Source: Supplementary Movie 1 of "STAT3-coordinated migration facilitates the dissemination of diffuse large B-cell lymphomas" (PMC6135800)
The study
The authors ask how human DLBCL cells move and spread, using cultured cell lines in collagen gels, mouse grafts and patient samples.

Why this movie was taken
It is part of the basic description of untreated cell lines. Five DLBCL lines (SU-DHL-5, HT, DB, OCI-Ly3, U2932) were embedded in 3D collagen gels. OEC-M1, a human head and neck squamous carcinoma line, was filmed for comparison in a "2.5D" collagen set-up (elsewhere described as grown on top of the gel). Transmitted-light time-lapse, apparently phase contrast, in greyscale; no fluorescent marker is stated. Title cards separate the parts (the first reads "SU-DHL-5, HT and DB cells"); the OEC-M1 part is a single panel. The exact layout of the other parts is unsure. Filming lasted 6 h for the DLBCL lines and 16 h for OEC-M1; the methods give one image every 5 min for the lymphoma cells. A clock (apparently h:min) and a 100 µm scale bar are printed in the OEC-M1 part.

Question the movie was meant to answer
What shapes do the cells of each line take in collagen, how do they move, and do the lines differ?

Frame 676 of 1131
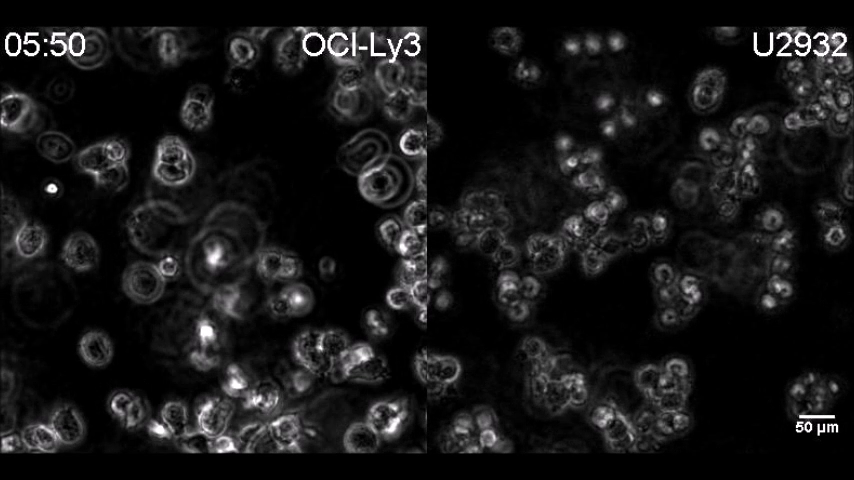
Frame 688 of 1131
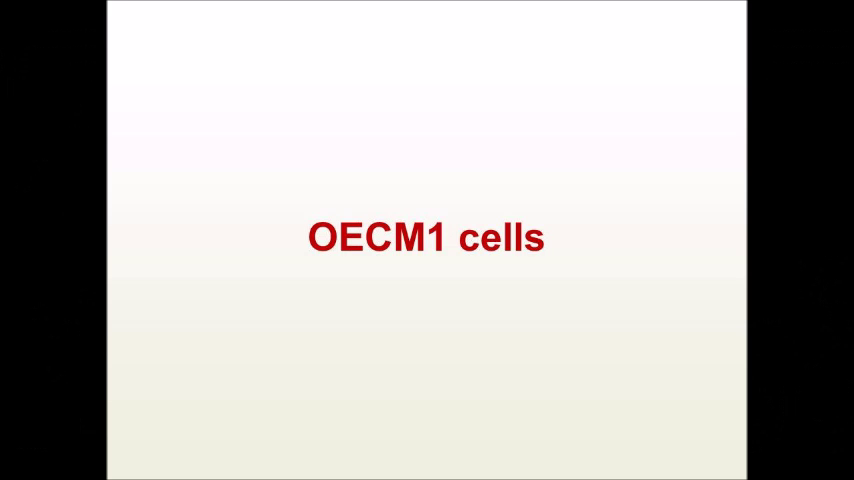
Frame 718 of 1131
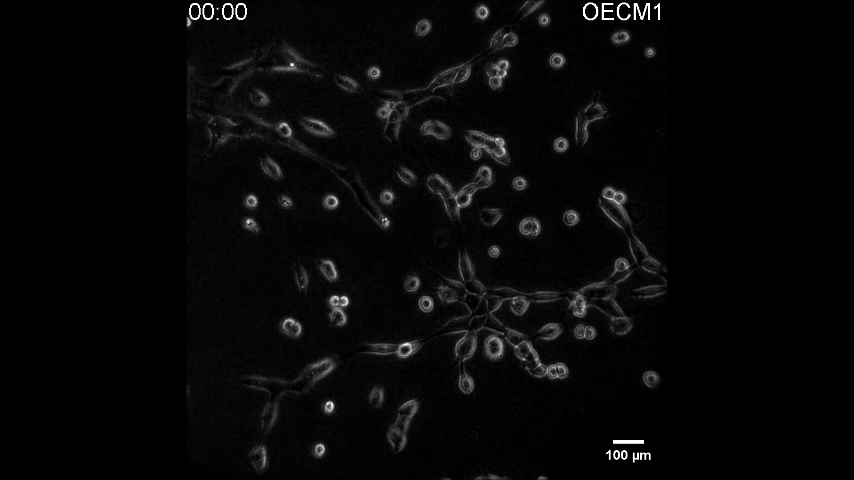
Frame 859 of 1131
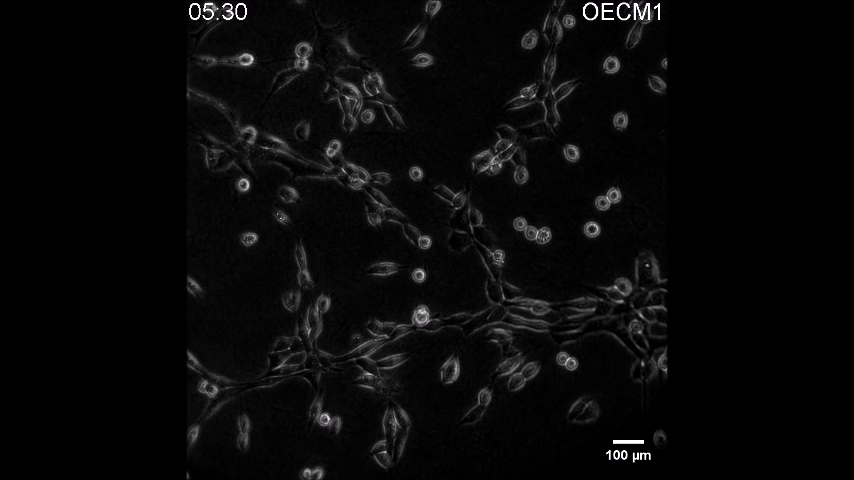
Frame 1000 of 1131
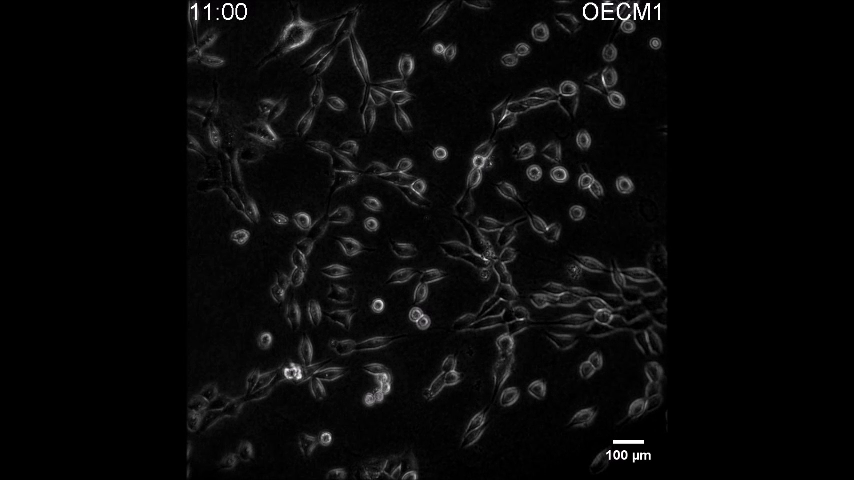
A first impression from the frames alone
One OEC-M1 carcinoma cell divides into three similar daughters that all spread again. Seen: an angular cell becomes one large, very bright round cell (06:00), blebs and splits, and by 07:10 three similar round bodies touch in its place. All three are spindles by about 07:40. Established: three-way splitting usually reflects a multipolar spindle from extra centrosomes or a polyploid mother, and the daughters often die or fuse again. Here all three respread and rejoin the population, at least for the following images. Inference: this line may generate aneuploid diversity during ordinary culture on collagen. The background describes OEC-M1 only as a comparison for shape and movement.

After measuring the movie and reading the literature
One carcinoma cell divides into three lasting daughters
In one of about 26 divisions seen in the film, a single oversized head-and-neck cancer cell with no neighbour in reach rounds up and splits into three cells instead of two, and three cells can still be made out when the film ends about nine hours later.

What cannot be tested comes first. The film has no spindle, centrosome or DNA marker and one image per 10 minutes, so the cause of the split, the DNA content of the daughters and any role of collagen are untested. The claim I keep concerns one cell: 1 of about 26 divisions read by eye.

In the OEC-M1 part an isolated angular cell retracts into one bright ring at 5:40, stays round to 6:30, blebs at 6:40 and becomes three touching bodies by 7:10. An automatic count of dark centres enclosed by bright rings goes from one to two to three, and stays at three for three images. Two-way controls show two once separated, though the count overcounts in one crowded control and drops temporarily when the event's cells flatten.

The obvious mistake would be to count a neighbour. That does occur in this film near (593,229). Here nothing lies within 24 pixels, almost two mother-ring diameters, from rounding to the trio. One low distance reading at 5:30 was a fragment of the cell's own edge. Two cells did not round together: the outline is separate from 4:40. Before that, at 4:00-4:30, it touched other cells, so an earlier fusion remains possible.

The mother was large: ring about 13.5 pixels against a median of 10 in twenty cells that split two ways. Yet two comparable giants split into two, so size permits a three-way split without dictating it.

Three outlines can be followed by eye to the last image, almost nine hours later, with poor separation at 8:00-9:50. One daughter rounds from about 10:00 and mostly stays round, and none divides. Persistence is seen; proliferation is not. "Rejoin the population" is too strong, since the three mostly stay in contact.

I put spontaneous tripolar division of an enlarged cell at 90%. Rapid two-step cleavage or an anucleate third body is the main rival. Eight less clear divisions, rechecked at full rate, were all two-way; one crowded cluster could not be scored.

The paper uses OEC-M1 only as a shape and movement comparison in the text, Fig. 1d and Supplementary Fig. 1c. The nearest known work reports spontaneous tripolar mitosis at 1-2% in MCF10A with nearly all progeny surviving a day, and head and neck lines show 4-8% multipolar figures. What is left is one clean example in another line: true, but ordinary.

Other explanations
Neighbour moved in: about 1%. It does happen in this film: near (593,229) a two-way division plus an arriving cell mimics a trio at 6:10. Here nothing is within 24 px. Two cells rounding together: about 2%. The cell is a separate outline from 4:40 and a single smooth ring for six images; at 4:00-4:30 it touches other cells, so an earlier fusion as the origin of its size is not excluded. Two-step cleavage or an anucleate third body: about 7%. Two bodies at 6:50 and a dim third at 7:00 allow it; the third has a similar outline, spreads and persists. Repeated or spliced frames: not the cause, the repeat pattern is regular.

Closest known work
Nearest: PMC13325660 (opened, passages). Spontaneous, mostly tripolar, mitosis at about 1-2% in untreated MCF10A, 99.4% of progeny surviving >24 h or to next mitosis. Same: untreated, live-imaged, surviving three-way daughters. Differs: cell line, DNA label, large numbers, genomics. PMC2376110 (opened, passages): tri-, tetra- and hexapolar figures at 4-8% in four head and neck tumour lines, cells with enlarged nuclei carrying extra centrioles; fixed cells, no daughter fate. PMC2289843 (opened, passages): near-random chromosome allotment in multipolar mitoses; progeny of colorectal lines rarely form clones. PMC6721694 (opened, passages): heat-stressed polyploid cancer cells survive and divide bipolar or multipolar. PMC5940398 (abstract only): drug-induced mitotic catastrophe in OECM1. Left as new: one filmed example in untreated OEC-M1, for which my searches returned no earlier report.

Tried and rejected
Apparent trio near (593,229): neighbour joining a two-way division. Stack of round bodies near (418,318) at 4:10: crowded, not scorable, so a second three-way case there is neither shown nor excluded. Two other giant mothers: two-way. Eight less clear divisions rechecked: two-way. Daughter-volume test: circle fits unstable, no claim made. Printed scale (31 px = 100 um) gives implausibly large cells, so I use pixels and ratios.

